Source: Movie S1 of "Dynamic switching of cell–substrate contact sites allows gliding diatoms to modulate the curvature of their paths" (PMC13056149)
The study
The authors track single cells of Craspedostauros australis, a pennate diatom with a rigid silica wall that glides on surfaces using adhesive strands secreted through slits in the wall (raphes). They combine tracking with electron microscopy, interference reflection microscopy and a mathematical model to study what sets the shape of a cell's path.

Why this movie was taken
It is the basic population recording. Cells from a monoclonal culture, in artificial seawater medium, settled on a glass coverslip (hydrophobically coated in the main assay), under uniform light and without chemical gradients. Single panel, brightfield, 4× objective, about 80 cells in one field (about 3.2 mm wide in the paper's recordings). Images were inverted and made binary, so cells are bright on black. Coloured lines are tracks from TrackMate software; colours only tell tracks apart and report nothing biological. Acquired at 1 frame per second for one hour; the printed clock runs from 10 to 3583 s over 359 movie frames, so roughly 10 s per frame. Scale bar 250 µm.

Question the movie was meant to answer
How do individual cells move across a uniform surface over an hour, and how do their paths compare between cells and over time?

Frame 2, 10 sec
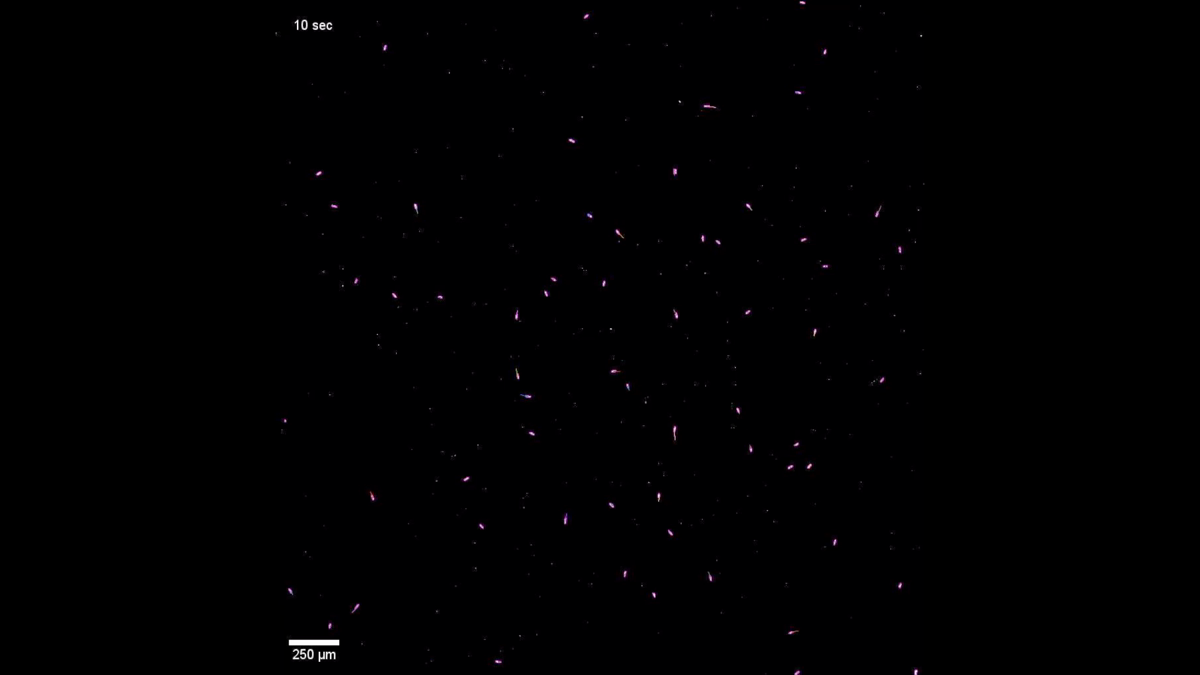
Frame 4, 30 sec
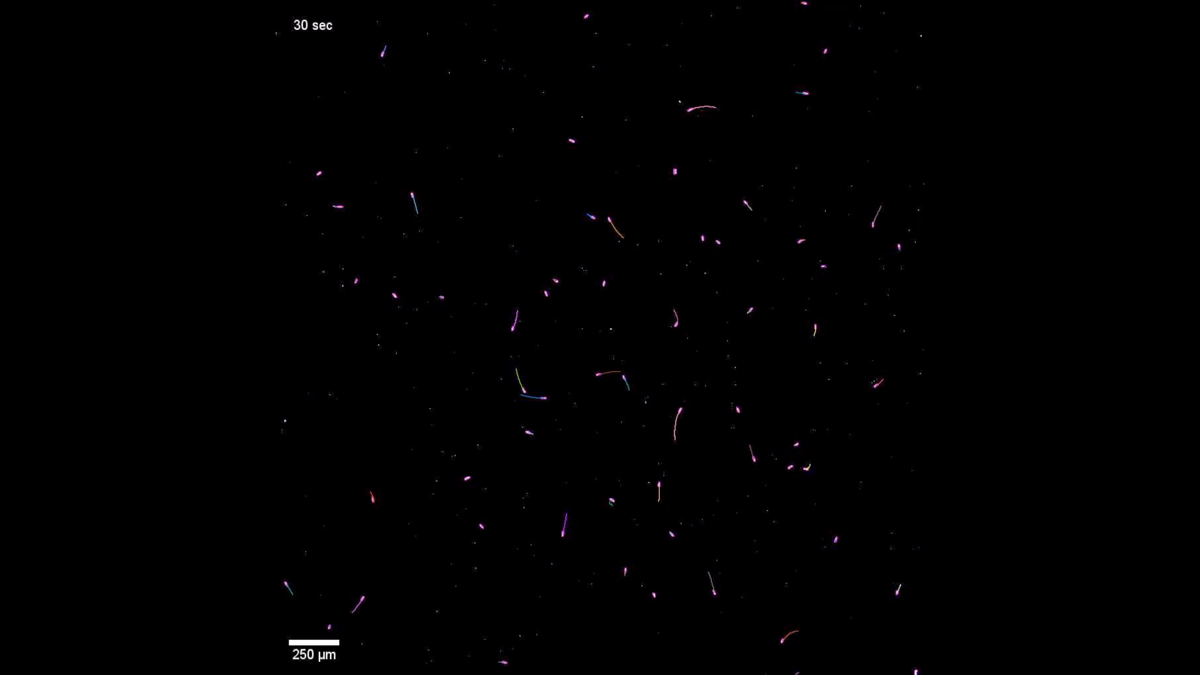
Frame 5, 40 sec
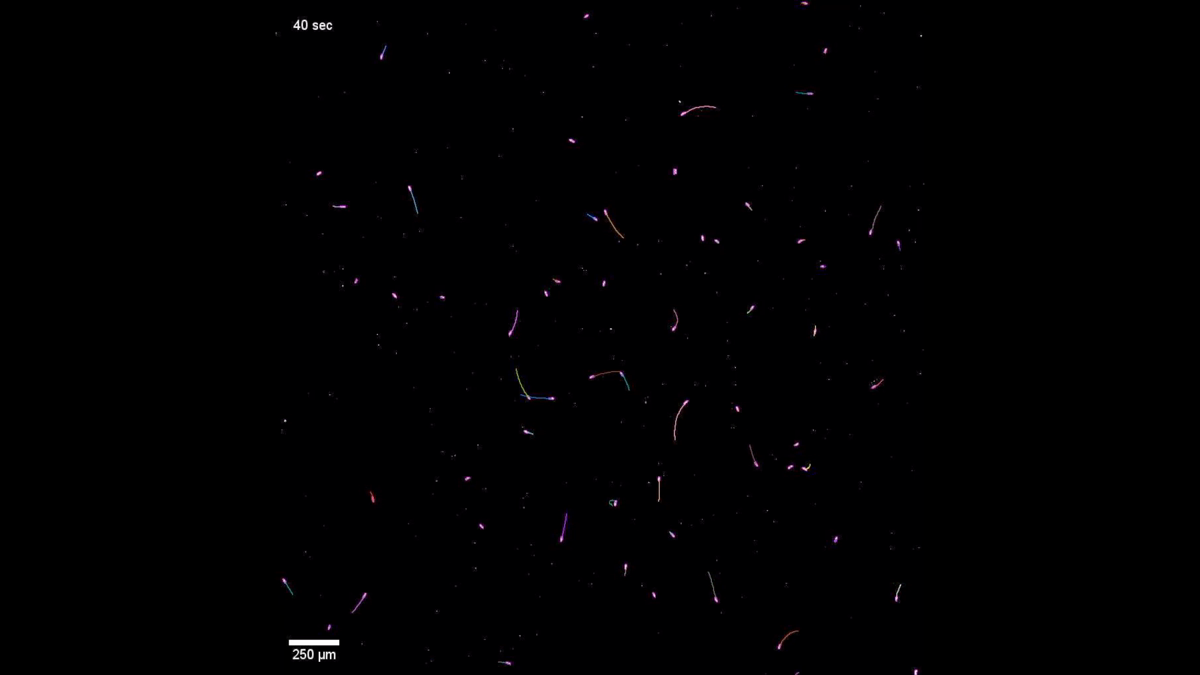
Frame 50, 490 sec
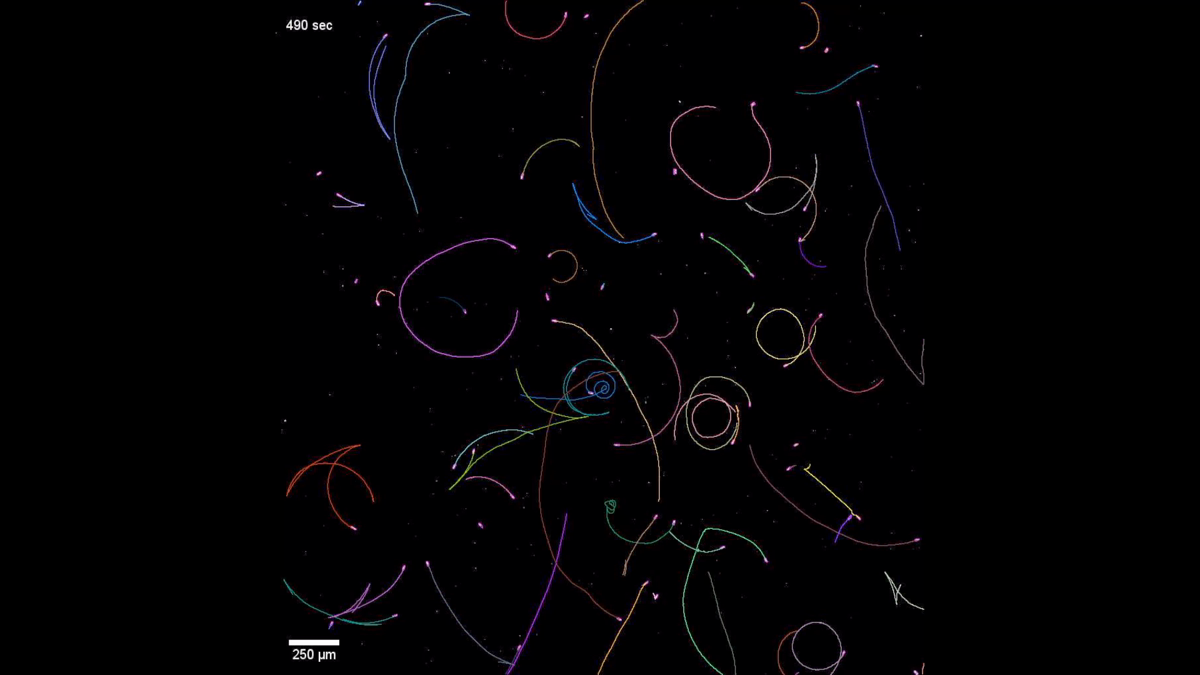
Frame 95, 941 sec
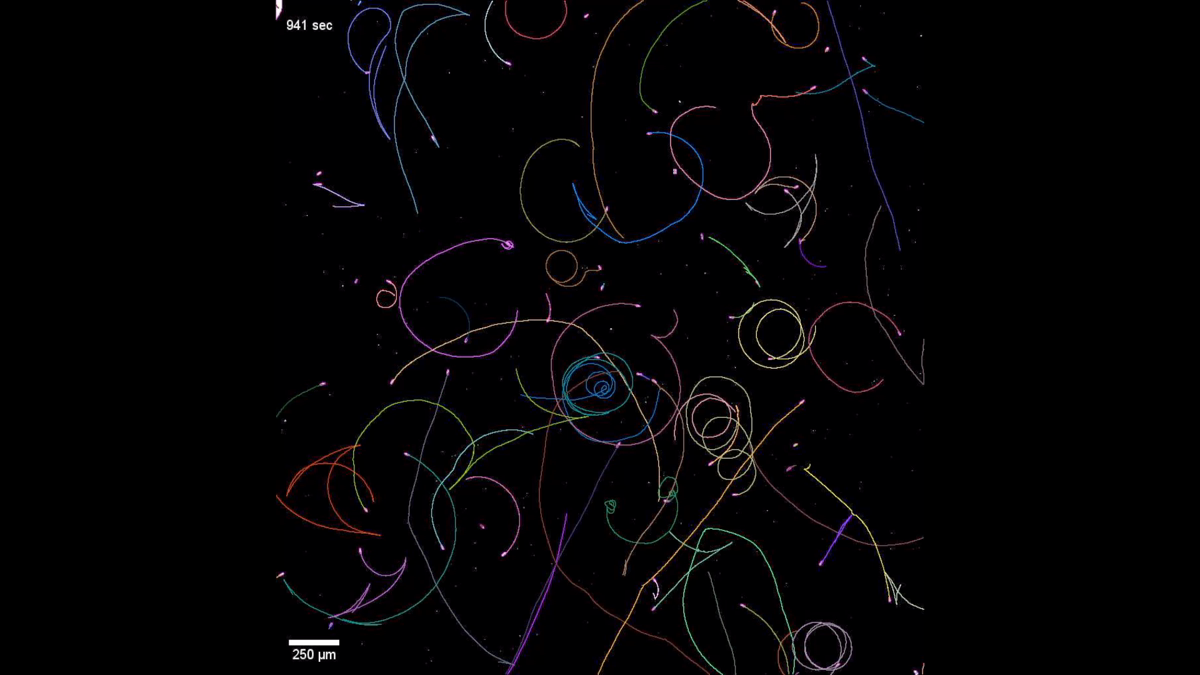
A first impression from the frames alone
Curvature jumps up abruptly, then relaxes slowly: the cell drops from a near-straight run into its tightest curl and unwinds through ever wider laps. Seen: the cell glides nearly straight at frame 12, is in a very small curl by frame 22, then draws nested, widening laps until about frame 73 and leaves on a broad arc by frames 83-93. The rise in curvature takes at most about 100 s and the decay about 600 s. The notes record the unwinding but not this asymmetry. Inference: an abrupt loss of grip along most of the raphe, followed by slow recruitment of new adhesive strands or slow re-levelling of the cell, would give a sawtooth curvature record. The relaxation time would then report how fast adhesion is rebuilt. It is one clear case. The wide-arc cell left its curl much faster, and a cell at the top spirals inward late (around frames 275-320), so the asymmetry may not be general.

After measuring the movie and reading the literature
Diatom curls suddenly, then unwinds slowly: already reported
One gliding diatom snaps from a straight run into a tight curl and unwinds over about ten minutes, but the paper already plots and describes this very cell, and only 2 of 13 measurable curls in the movie, its own included, have that shape.

The test that would decide the interpretation, imaging this cell's contacts with the glass while it unwinds, does not exist in the material, and the tests that could be run did not favour the adhesion-clock reading.

The observation itself is right, for one cell. A diatom near the middle of the field glides almost straight at nearly 4 µm/s, slows, swings round on the spot and then draws wider and wider laps until it leaves on a broad arc. Curvature goes from about 3 per mm at frame 11 to a peak at frame 14, is 35 per mm by frame 20 and 4-5 per mm by frames 70-79. Movie S3 shows the same cell at 1 frame per second: the two paths agree to 1.6 µm at a 90 s offset, and the curl begins within 3-10 s.

The source paper builds Figure 2A-C on this cell. It says that curvature suddenly rose more than a hundredfold, then gradually decreased into a spiral of increasing radius, and replots part of the unwinding in SI Figure S12. The asymmetry is therefore already in print, without a fitted time.

The idea that the unwinding measures how fast adhesion is rebuilt is not supported. The decay is not one relaxation: curvature climbs again around frames 47-49, and the early and late parts give 224 and 130 s. Nor is the shape common. Fast entry with slow exit occurs in 2 of 13 complete curls, this cell's included; 7 of 13 are fast both ways and 1 is the reverse. In Movies S5 and S7 cells leave their curls abruptly, and in Figure 4C gradual rises precede sudden drops. In the other direction, one SI Figure S7 trace has a fast rise and slower fall, and one of four thresholds gave p=0.03 for slower exits. A weak bias is possible in so small and coarse a sample.

The likeliest account is the authors' own: loss of contact by one raphe branch starts the curl, and shifting traction along the raphe widens it. For this cell that is inference; predicted curvatures for the contact modes overlap too much to tell them apart. Searches and passages of two related papers gave no adhesion-recovery time. The event is real, ordinary for this species and already in the paper.

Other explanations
(1) Slow rebuilding of adhesion, decay as an adhesion clock (first reader): about 10%. For: speed and curvature recover together; middle panel of SI Fig. S7 shows an abrupt rise and a slower, stepped fall within 1R contact. Against: radius held for 2-3 laps and then an abrupt exit (S5; S7); slow rise with abrupt drop in the left panel of SI Fig. S7 and in Fig. 4C; early and late decay differ (224 against 130 s) with a relapse between; only 2 of 13 curls have the shape. Contact length never measured. (2) Irregular wandering of curvature, this cell being a striking pick: about 35% for the asymmetry itself. For: no consistent entry/exit bias across thresholds. Against: one of four threshold choices gives p=0.03 for slower exits and more sawtooth than reverse cases, 2 against 1. (3) Tracking, binarisation or display artefact: under 2%; two recordings of the event agree to 1.6 µm. (4) Encounter with another cell: about 5%; no neighbour at the curl site in frames 12-22, though debris below the binary threshold is not excluded.

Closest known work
PMC13056149 (source, opened): nearest known; same cell, same abrupt rise and gradual decrease, plotted. Left as new: only an approximate rise time (3-10 s), decay-fit sensitivity and a small count showing the shape is uncommon; no new phenomenon. PMC11962607 (opened at passages): five other diatoms, Glide/Reverse/Pivot/Stop states, pivots when partly attached cells rotate, speed and curvature inversely related; no unwinding spiral in the passages read. PMC11420354 (opened at passages): C. australis myosins; mentions circular, spiral and sigmoidal tracks generally; no curvature kinetics in the passages read.

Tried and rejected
First tracking was swamped by trail crossings (1,023 pieces); replaced (105 tracks). First S3 alignment gave rms 8 µm because a second cell entering the crop was picked up near 204 s; nearest-blob tracking brought it to 1.6 µm. Single exponential rejected. Asymmetry as a rule: first filter, 15 curls, exit slower 8, faster 3, tied 4, p=0.28, other thresholds 0.03-0.86; peak-based times 0.06-0.81. After excluding near-stopped events, 13 curls: exit slower 8, faster 3; other thresholds 2 against 4, 5 against 3, 8 against 2. A weak bias to slower exits is therefore not excluded; curls from one cell are not independent and 10 s sampling hides fast entries. Rate-of-change skew 0.19 over 6,735 points, slightly favouring faster rises.

